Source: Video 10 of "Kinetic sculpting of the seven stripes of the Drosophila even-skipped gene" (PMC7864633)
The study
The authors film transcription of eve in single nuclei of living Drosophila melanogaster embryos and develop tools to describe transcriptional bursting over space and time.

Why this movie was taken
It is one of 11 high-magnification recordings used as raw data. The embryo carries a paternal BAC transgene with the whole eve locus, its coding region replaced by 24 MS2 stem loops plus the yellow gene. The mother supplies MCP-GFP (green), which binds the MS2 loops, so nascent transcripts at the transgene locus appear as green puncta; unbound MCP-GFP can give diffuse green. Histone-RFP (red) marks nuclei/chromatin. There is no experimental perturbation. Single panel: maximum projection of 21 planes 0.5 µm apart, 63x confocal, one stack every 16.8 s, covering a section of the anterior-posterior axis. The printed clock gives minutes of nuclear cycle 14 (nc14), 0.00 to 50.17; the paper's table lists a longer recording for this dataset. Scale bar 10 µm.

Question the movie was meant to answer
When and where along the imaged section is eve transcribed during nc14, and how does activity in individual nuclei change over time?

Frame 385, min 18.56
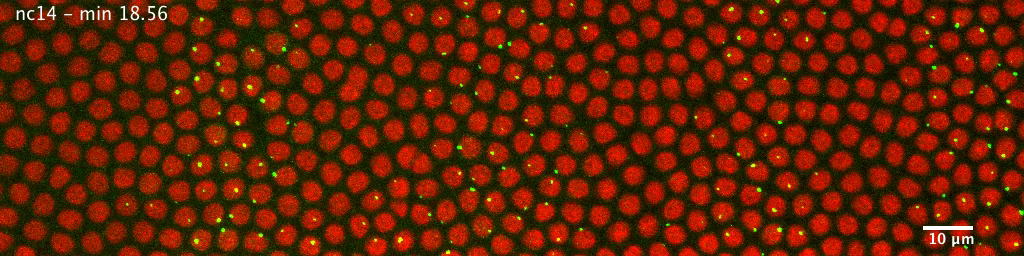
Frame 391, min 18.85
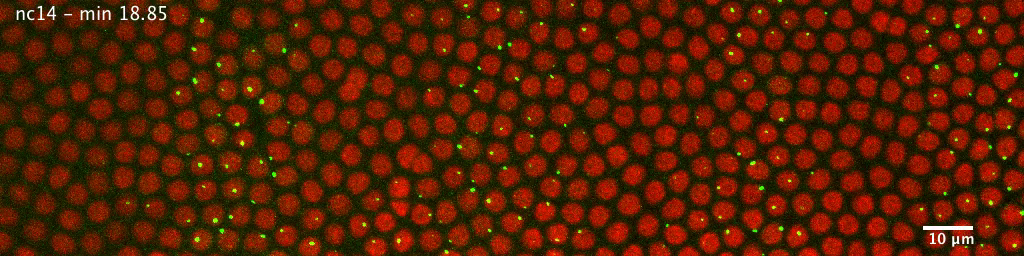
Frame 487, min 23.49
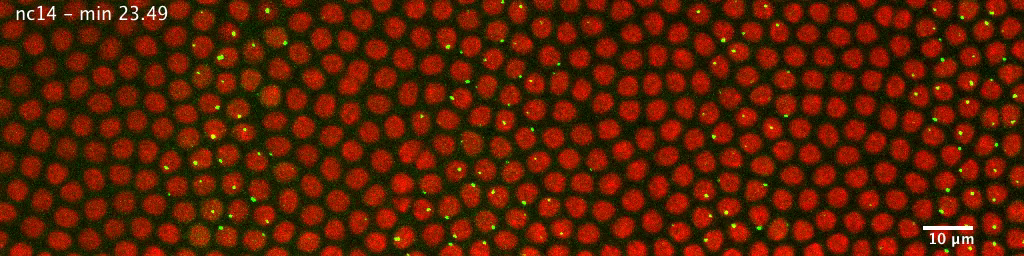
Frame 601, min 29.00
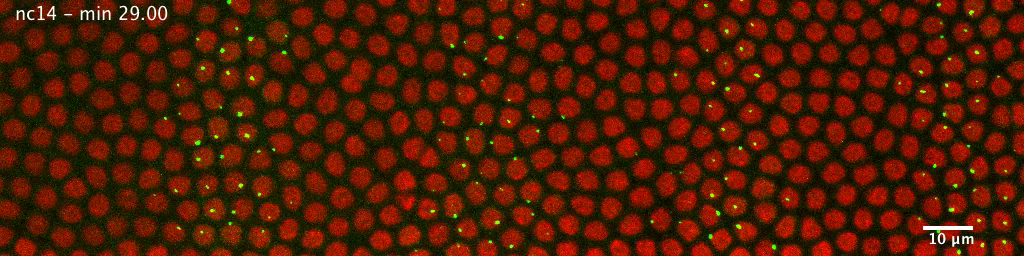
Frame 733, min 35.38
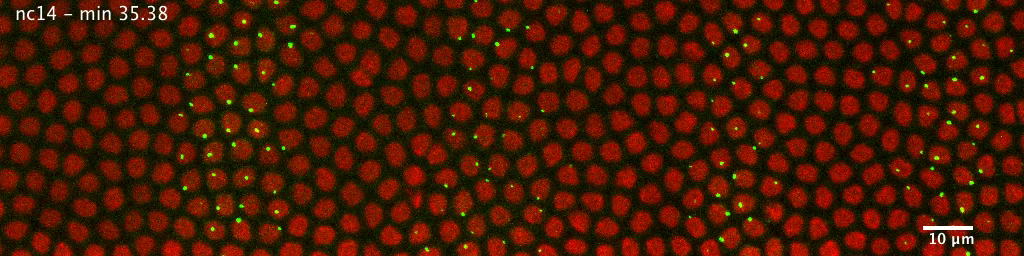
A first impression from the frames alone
Neighbouring stripe 1 nuclei shut off together near 22-23 min, then fire again one after another. Seen: three adjoining nuclei all carry MCP-GFP puncta at 20.01 and 21.46 min. At 23.49 and 24.36 min none is detectable. One returns faintly at 25.52 and is bright at 27.26, the second is on by 27.26, and the third by 29.87. All three then stay mostly active to about 44 min, although the third weakens afterwards. Histone-RFP stays steady through the gap and nearby loci remain visible, so lost depth is a poor explanation. Some of the posterior loci counted as lost at 23.49 min were therefore not permanently repressed. Inference: the shared silence, with recovery into a longer-lasting state, looks less like independent bursting than like a handover from an early stripe enhancer to later control, for example Eve autoregulation. A repressor that passes through these rows is another possibility. Three nuclei could still coincide by chance.

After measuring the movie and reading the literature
Three neighbouring stripe nuclei pause together, probably by chance
Three touching nuclei at the back edge of the first eve stripe do go silent for a few minutes at about the same time and restart one by one, but pauses this well matched turn up among neighbours about as often as random burst timing predicts.

The test that would settle the proposed mechanism, a reporter lacking the late element or carrying the stripe 1 enhancer alone, is not among these movies. The statistical test that could be run went against the synchrony claim, with limited power.

In the early fly embryo eve is read out in bursts, and each stripe is a band of nuclei bursting at different moments. The reader saw three touching nuclei at the back of stripe 1 fall silent near 22-23 min and return in turn, and suggested a handover between enhancers.

The event is real in 3 of 3 nuclei. They drop through half-brightness at 22.0, 22.3 and 22.9 min and recover at 26.4, 27.3 and 29.6 min (seen). Their histone signal does not fall, so this is not lost focus or bleaching. One nucleus keeps a faint flickering signal until about 23.8 min.

The synchrony needs no special cause. Among 46 stripe 1 nuclei there is one such matched group of three, the reported one; shuffled timing gives 1.1, and swapping traces within rows gives 1.25. Over five embryos, 26 matched neighbour pairs compare with 23-24 expected. Pause onsets at 22-24 min in this movie number 6 of 41 against 3.7 expected (p=0.14), 8 of 55 against 5.4 at half-maximum (p=0.17).

Some results lean the other way. Pooled groups of three are 6 against 2.7 under one null (p=0.09), and one other embryo, D11, has 3 against 0.52 (p=0.03), though not under the second null. Simulations find a single truly coupled triplet only 18% of the time, and five 95% of the time. Widespread coupling is therefore unlikely; one real coupled patch is not excluded.

A weaker regional effect is open. Relative to the core, stripe 1 edges are less active at 20-26 min by about a tenth (p=0.03 or 0.08, depending on the edge definition), but a true dip and return appears in 3 of 5 embryos, and in this movie mainly on the anterior side, away from the three nuclei. Edge troughs beat shuffled timing in three embryos but not in this one. The paper's Figure 6B plots stripe 1 narrowing and partly refilling at this time, and Figures 3A and 4D-E show single nuclei pausing near 20 min and then staying active. The supplement covering all movies starts at 25 min and cannot show the pause's beginning.

Late-element activity in stripe 1 after about 30 min has outside support, but this movie does not show which enhancer acts. Largely independent bursting at a stripe edge remains the best reading, about 70% likely.

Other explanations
Not mutually exclusive. (1) Regional edge dip: stripe 1 margins have lower activity at about 20-26 min, raising the odds of overlapping pauses without synchronising neighbours, about 15-20%. For: position-defined edge rows, ON at 12-16/20-26/30-34 min: D9 0.82/0.68/0.92, D8 0.90/0.63/0.81, D11 0.86/0.79/0.94, cores steadier. Flank-minus-core change is negative in 5 of 5 embryos with the wider edge (mean -0.10, t-test p=0.03) but 4 of 5 with the narrower edge (-0.08, p=0.08); stripe 2 -0.015 (p=0.82) and -0.04 (p=0.55). Against: a true dip below both before and after exists in only 3 of 5; single-embryo bootstrap intervals include or nearly touch zero; in D9 it is mainly anterior (0.91/0.67/0.96), not posterior (0.73/0.70/0.87), where the three nuclei lie; D9 shift test p=0.93. (2) Handover from stripe 1 enhancer to late element: timing is plausible because stripe 1 appears after about 30 min when its enhancer is deleted (PMC11627552), but which enhancer acts is untested here; about 10%. (3) Passing repressor: no repressor imaged; untested; about 5%. (4) Focus, bleaching or tracking artefact: contradicted by steady histone signal and bright neighbours; under 2%.

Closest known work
Nearest: PMC7864633 (source, opened): same nuclei, stochastic bursting, example traces with a pause then sustained activity; no synchrony test in the passages read. PMC11627552 (opened at search terms): eve-MS2 BAC without stripe 1 enhancer still shows a dim stripe 1 after about 30 min, which the authors tentatively assign to the late element; the passages read do not report a pause between phases. PMC10373528 (opened at search terms): ftz moves from short dim to longer brighter bursts through an about 10 min intermediate phase between two enhancers; same kind of handover, different gene, no shared silence of neighbours in the passages read. PMC10948998 (opened at search terms): eve stripe widths change in mid nc14 with Kr dose, stripes 2-5. PMC5402966: search hit only, not opened. What is left as new: only the negative synchrony test and an uncertain edge-row dip.

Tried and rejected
Neighbour synchrony at four settings, two nulls each. At threshold 35 the test misses the reported triplet because B flickers, so those negatives (pooled 17 pairs vs 28/22) are not decisive; the half-maximum rule, which finds the triplet, is the one relied on. Stripe-wide clustering of pause onsets: no significant excess, though the main movie leans high at 22-24 min. ON-OFF-ON scan: in D9 the 23 min window is the peak (10 of 32 nuclei off, 6 recover; other windows 1-7 off), which favours the reader, but the window was chosen from this movie; D8 peaks nearby (21.5 min: 10 of 26, 8 recover); D1 shows no peak there and D10 peaks at 17 min (11 of 27). Edge trough against time shifts: D8 p=0.007, D10 p<0.001, D11 p=0.016 favour a shared trough, D9 p=0.93 and D1 p=0.26 do not; D10's is at 18 min and partly shared by its core. Edge test selecting nuclei active before and after gave the same sign in 5 of 5 but is open to regression to the mean; replaced by the position-only test. Video 21 overlays failed. Not possible here: 3D raw traces, late-element deletion, stripe 1 enhancer-only reporter.

